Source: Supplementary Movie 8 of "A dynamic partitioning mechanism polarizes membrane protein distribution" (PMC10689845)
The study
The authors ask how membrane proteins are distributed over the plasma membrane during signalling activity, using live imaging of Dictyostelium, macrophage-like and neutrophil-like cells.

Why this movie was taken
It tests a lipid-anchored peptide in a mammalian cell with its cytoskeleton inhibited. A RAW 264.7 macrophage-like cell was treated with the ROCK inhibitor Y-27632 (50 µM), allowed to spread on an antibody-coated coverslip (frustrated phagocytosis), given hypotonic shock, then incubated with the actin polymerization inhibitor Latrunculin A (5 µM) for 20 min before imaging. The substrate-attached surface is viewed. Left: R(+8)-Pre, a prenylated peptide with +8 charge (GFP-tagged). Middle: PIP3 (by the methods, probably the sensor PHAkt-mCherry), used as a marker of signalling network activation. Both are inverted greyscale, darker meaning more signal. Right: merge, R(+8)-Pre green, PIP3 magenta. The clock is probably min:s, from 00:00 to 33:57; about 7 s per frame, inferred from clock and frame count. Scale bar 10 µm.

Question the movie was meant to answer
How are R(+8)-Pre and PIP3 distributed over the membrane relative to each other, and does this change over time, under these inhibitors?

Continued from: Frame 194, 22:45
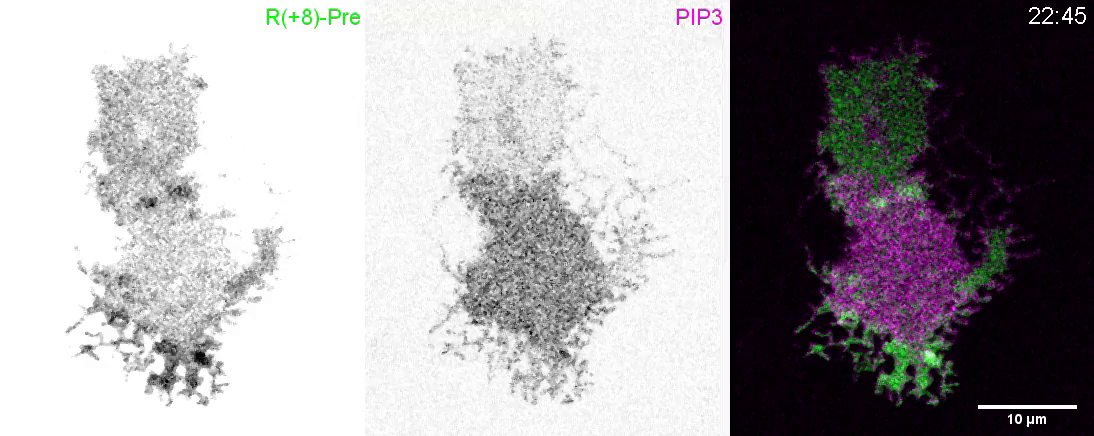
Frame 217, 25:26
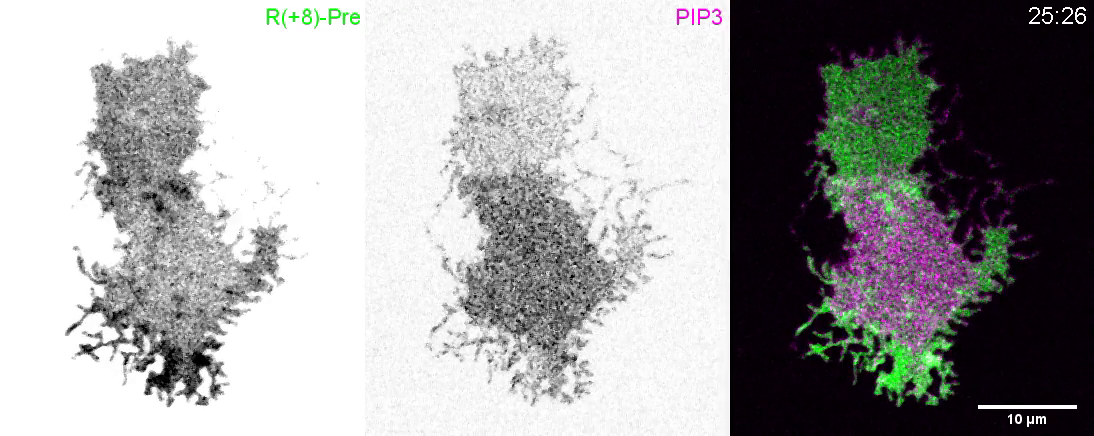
The PIP3 territory still ends abruptly at the neck, with no clear advance or retreat in 2 min 41 s, while the peptide pools inside that border keep rearranging. The two R(+8)-Pre pools converge by 23:41, separate by 24:02, weaken at 24:30, then strengthen again at 24:58 and spread into a broken band by 25:26. Mobile folds or vesicles touching the ventral membrane would fit this better than stable lipid domains. The extra sensor that marked the central pool until about 23:06 is lost by 23:13, although its peptide remains, so stacking of PIP3-rich membrane alone does not explain the pools.

In the vacated lobe, the weak sensor-rich patch changes outline and briefly splits around 24:30, but persists where peptide is slightly sparser. The patch changes shape around a fixed spot carrying both probes, which supports a small, dynamic PIP3 domain anchored at a local membrane structure, although cytosolic sensor remains possible.

R(+8)-Pre rises in lobe and body together by 25:26 as marginal processes sharpen, so focus or acquisition is likelier than recruitment. The lobe and margins stay peptide-richer than the PIP3-rich body under both inhibitors.

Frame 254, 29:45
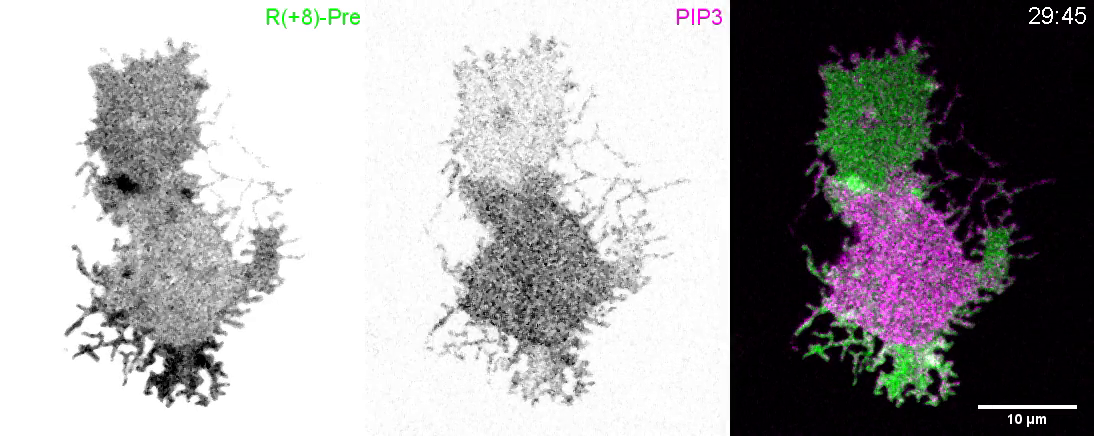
The PIP3 territory slips back about 0.5 µm at the neck over these four minutes, mainly by 28:14, and the peptide pools come to lie along that border instead of inside it. The broken R(+8)-Pre band becomes an oblique streak by 26:08, then two flank pools by 26:50. The right pool is denser at 27:32, the two are similar by 28:21, and the left dominates at 29:03-29:45 as the right shrinks to a small spot. This see-sawing could be peptide exchanging between pools, or mobile folds or vesicles changing contact with the membrane; neither pool shows matching sensor enrichment.

In the vacated lobe, the weak PIP3 patch spreads and gains a companion by 26:50, and by 29:03 both are compact spots, the companion dimming afterwards. Peptide is clearly sparser at the companion, and in a ring around the main spot's two-probe core. This strengthens the case for small dynamic PIP3 domains that exclude peptide without new actin assembly.

The lobe-body sensor contrast looks sharper from 26:50, but background outside the cell falls too, so it does not establish increased PI3K output.

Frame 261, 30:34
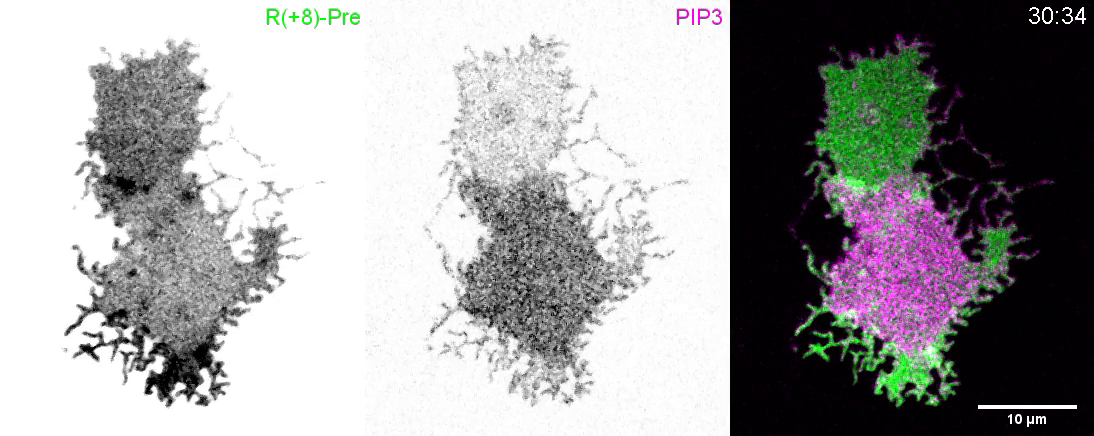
The PIP3 territory holds its border at the neck, while the small PIP3 patches in the vacated lobe keep turning over. The main patch broadens by about 29:59-30:06 and looks faintly ring-like, with R(+8)-Pre sparser there around 30:06-30:20. Its companion becomes clearer again over the same period, so it had not simply died out after 29:03, as my last note implied. Both are weaker at 30:34. This fits local PIP3 production and breakdown continuing without new actin assembly, with peptide displaced where PIP3 rises, though the ring is close to the noise.

The see-sawing of the peptide pools pauses. The left pool stretches inward along the border and then draws back, still dominant, while the right spot weakens at 29:59 and recovers. Neither is lost, consistent with confined pools. R(+8)-Pre also deepens across the lobe as fine processes sharpen, so focus or acquisition probably explains that gain.

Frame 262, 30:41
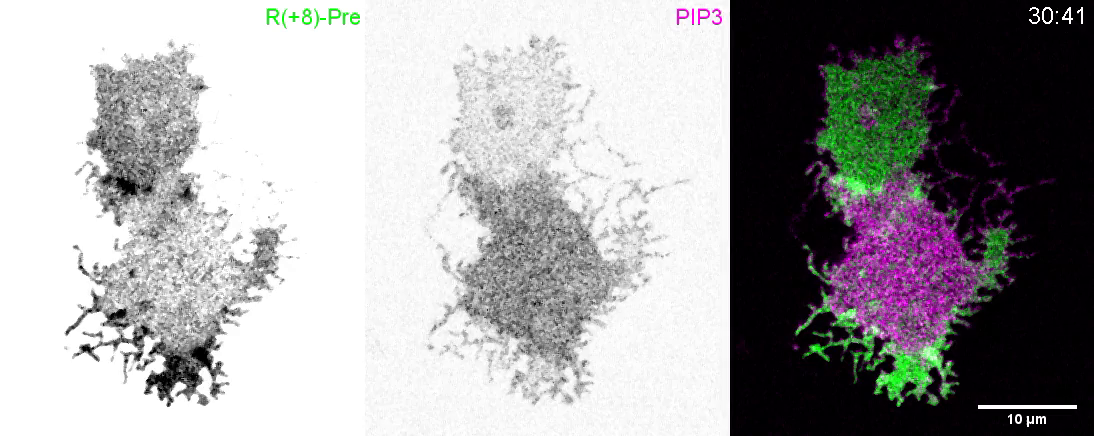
The membrane keeps its two territories over these 7 s, with the PIP3 border unmoved at the neck. R(+8)-Pre loses signal in the lobe, body and side lobe at once and almost disappears from the thin processes beside the body, yet the PIP3 sensor still traces those processes. They have therefore neither retracted nor simply gone out of focus, and a change in peptide-channel acquisition or scaling is likelier than peptide leaving the membrane. The sensor paler over the body, against a greyer background, is likewise weak evidence of PIP3 loss.

Against that drop, the left peptide pool, the small spot beside it and the right-flank pool all stay in place along the border, so they remain confined.

In the vacated lobe, the main PIP3 patch stands out again as a compact spot while its companion is faint. Its weakening at 30:34 was therefore probably partly noise, and the patch seems more persistent than my last note's turnover suggested.

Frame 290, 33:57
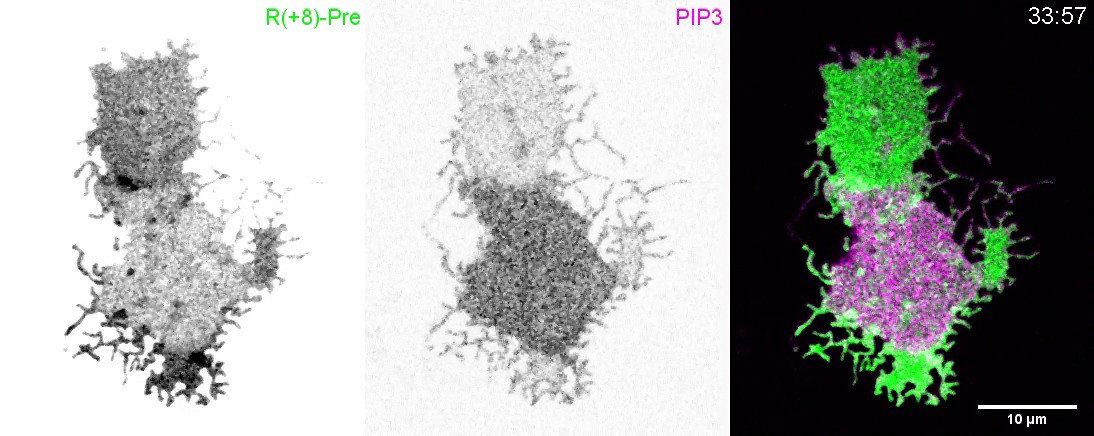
The cell reaches the end of the movie with its PIP3 border still at the neck, where it has lain within about 1 µm since roughly 14 min. Production and removal of PIP3, or restricted diffusion, therefore maintain two territories without new actin assembly. R(+8)-Pre stays densest in the vacated lobe, side lobe and lower margin, and sparser over the PIP3-rich body, where small fixed peptide puncta stand out. Its apparent overall gain is unreliable, because the greyscale and merge disagree on it from 32:12, which points to display scaling.

The lobe's main PIP3 patch keeps its peptide-poor surround until about 32:19. By 32:54 that surround has shrunk and refilled with peptide, leaving the small fixed core that carries both probes, now denser in peptide, while a weak sensor patch nearer the neck becomes clearer by 33:57. The surround turns over, whereas the core, probably a fold or vesicle, persists.

The right peptide pool loses density after 31:44 and mixed signal spreads behind the border, while the left pool narrows to a streak, so the pools remain mobile.

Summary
This macrophage-like cell keeps a long-lived, PIP3-rich active territory in its attached membrane, and R(+8)-Pre is denser outside it. Antibody contact normally activates PI3K to make PIP3, and phosphatases remove it. At 00:00 the sensor runs up the middle of the upper lobe, with peptide on the flanks and lower margin. By 03:09 the PIP3 front has retreated about 5 µm at 1.6 µm/min while the lobe stays attached, and peptide dominates the vacated membrane. The front then creeps another 4-5 µm, at about 0.2-0.5 µm/min for most of that time, until it settles at the neck near 14 min; after that it slips back only about 0.5 µm, around 27-28 min. A dense peptide spot accompanies much of the retreat. At the opposite end the territory's lower edge advances about 1-1.5 µm toward the margin and becomes sharper, so the territory shifts as well as shrinks. The lower margin stays sensor-poorer than the body throughout, without a reliable trend. Local PIP3 turnover or restricted diffusion probably holds the border. Overall brightness changes are unreliable because focus, acquisition and display varied.

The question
R(+8)-Pre and PIP3 have largely complementary distributions, and the peptide fills membrane that PIP3 leaves. At 00:00 they already differ but mix in the lower body. At 12:29 and 15:38 peptide fills the vacated lobe, and at 25:26 and 33:57 the border is sharp, with peptide densest in the lobe, side lobe and lower margin. Peptide is depleted from the PIP3 territory, not excluded: its signal over the lobe is roughly 1.2-1.6 times that over the body, a displayed ratio that changes with scaling, so the contrast cannot be said to grow steadily. The movie answers the distribution question clearly for this cell. It answers only partly whether sorting is independent of the cytoskeleton: the drugs' effects are not measured here, pre-existing actin may remain, and the first pattern predates the movie. No new lobe extends here, whereas one does in the paper's Supplementary Movie 7 with the same probes, which fits blocked protrusion. It also cannot show that charge is the cause, and an Akt PH sensor reports PI(3,4)P2 as well as PIP3 (PMC8379990).

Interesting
1. The PIP3 front stops at the neck, where the attached membrane narrows. Geometry may pin a signalling boundary; in Dictyostelium without actin polymerization, membrane curvature can pin PIP3 waves (PMC11079865). Alternatively the cell may be thicker behind the neck and hold more cytosolic sensor. Sure it stalls, unsure why. Test with patterned antibody shapes, a cytosolic volume marker, and FRAP across the border.

2. Small sensor-rich patches turn over in the vacated lobe, with peptide sparser where they rise (20:18-32:19). The main one surrounds a fixed spot carrying both probes, so a fold or vesicle may seed local PIP3 production. Fairly sure of the opposite changes, unsure of the seed. Test with a neutral membrane dye, TIRF and PI3K inhibition.

3. Peptide pools gather, split and shift near the border (a disc at 15:38, a broken band at 25:26, a flank streak at 33:57). They could be vesicles or folds beneath the membrane, or confined lipid pools. Sure they rearrange, unsure what they are. Test with correlative electron microscopy and FRAP.

4. Thin processes beside the body carry sensor but little peptide, whereas those at the lower margin are peptide-rich (25:26, 33:57). Neighbouring processes may keep different lipid states. Fairly sure of the contrast, less of its cause, since display clipping could hide faint peptide. Test with raw intensity ratios and a PIP3-blind PH mutant.

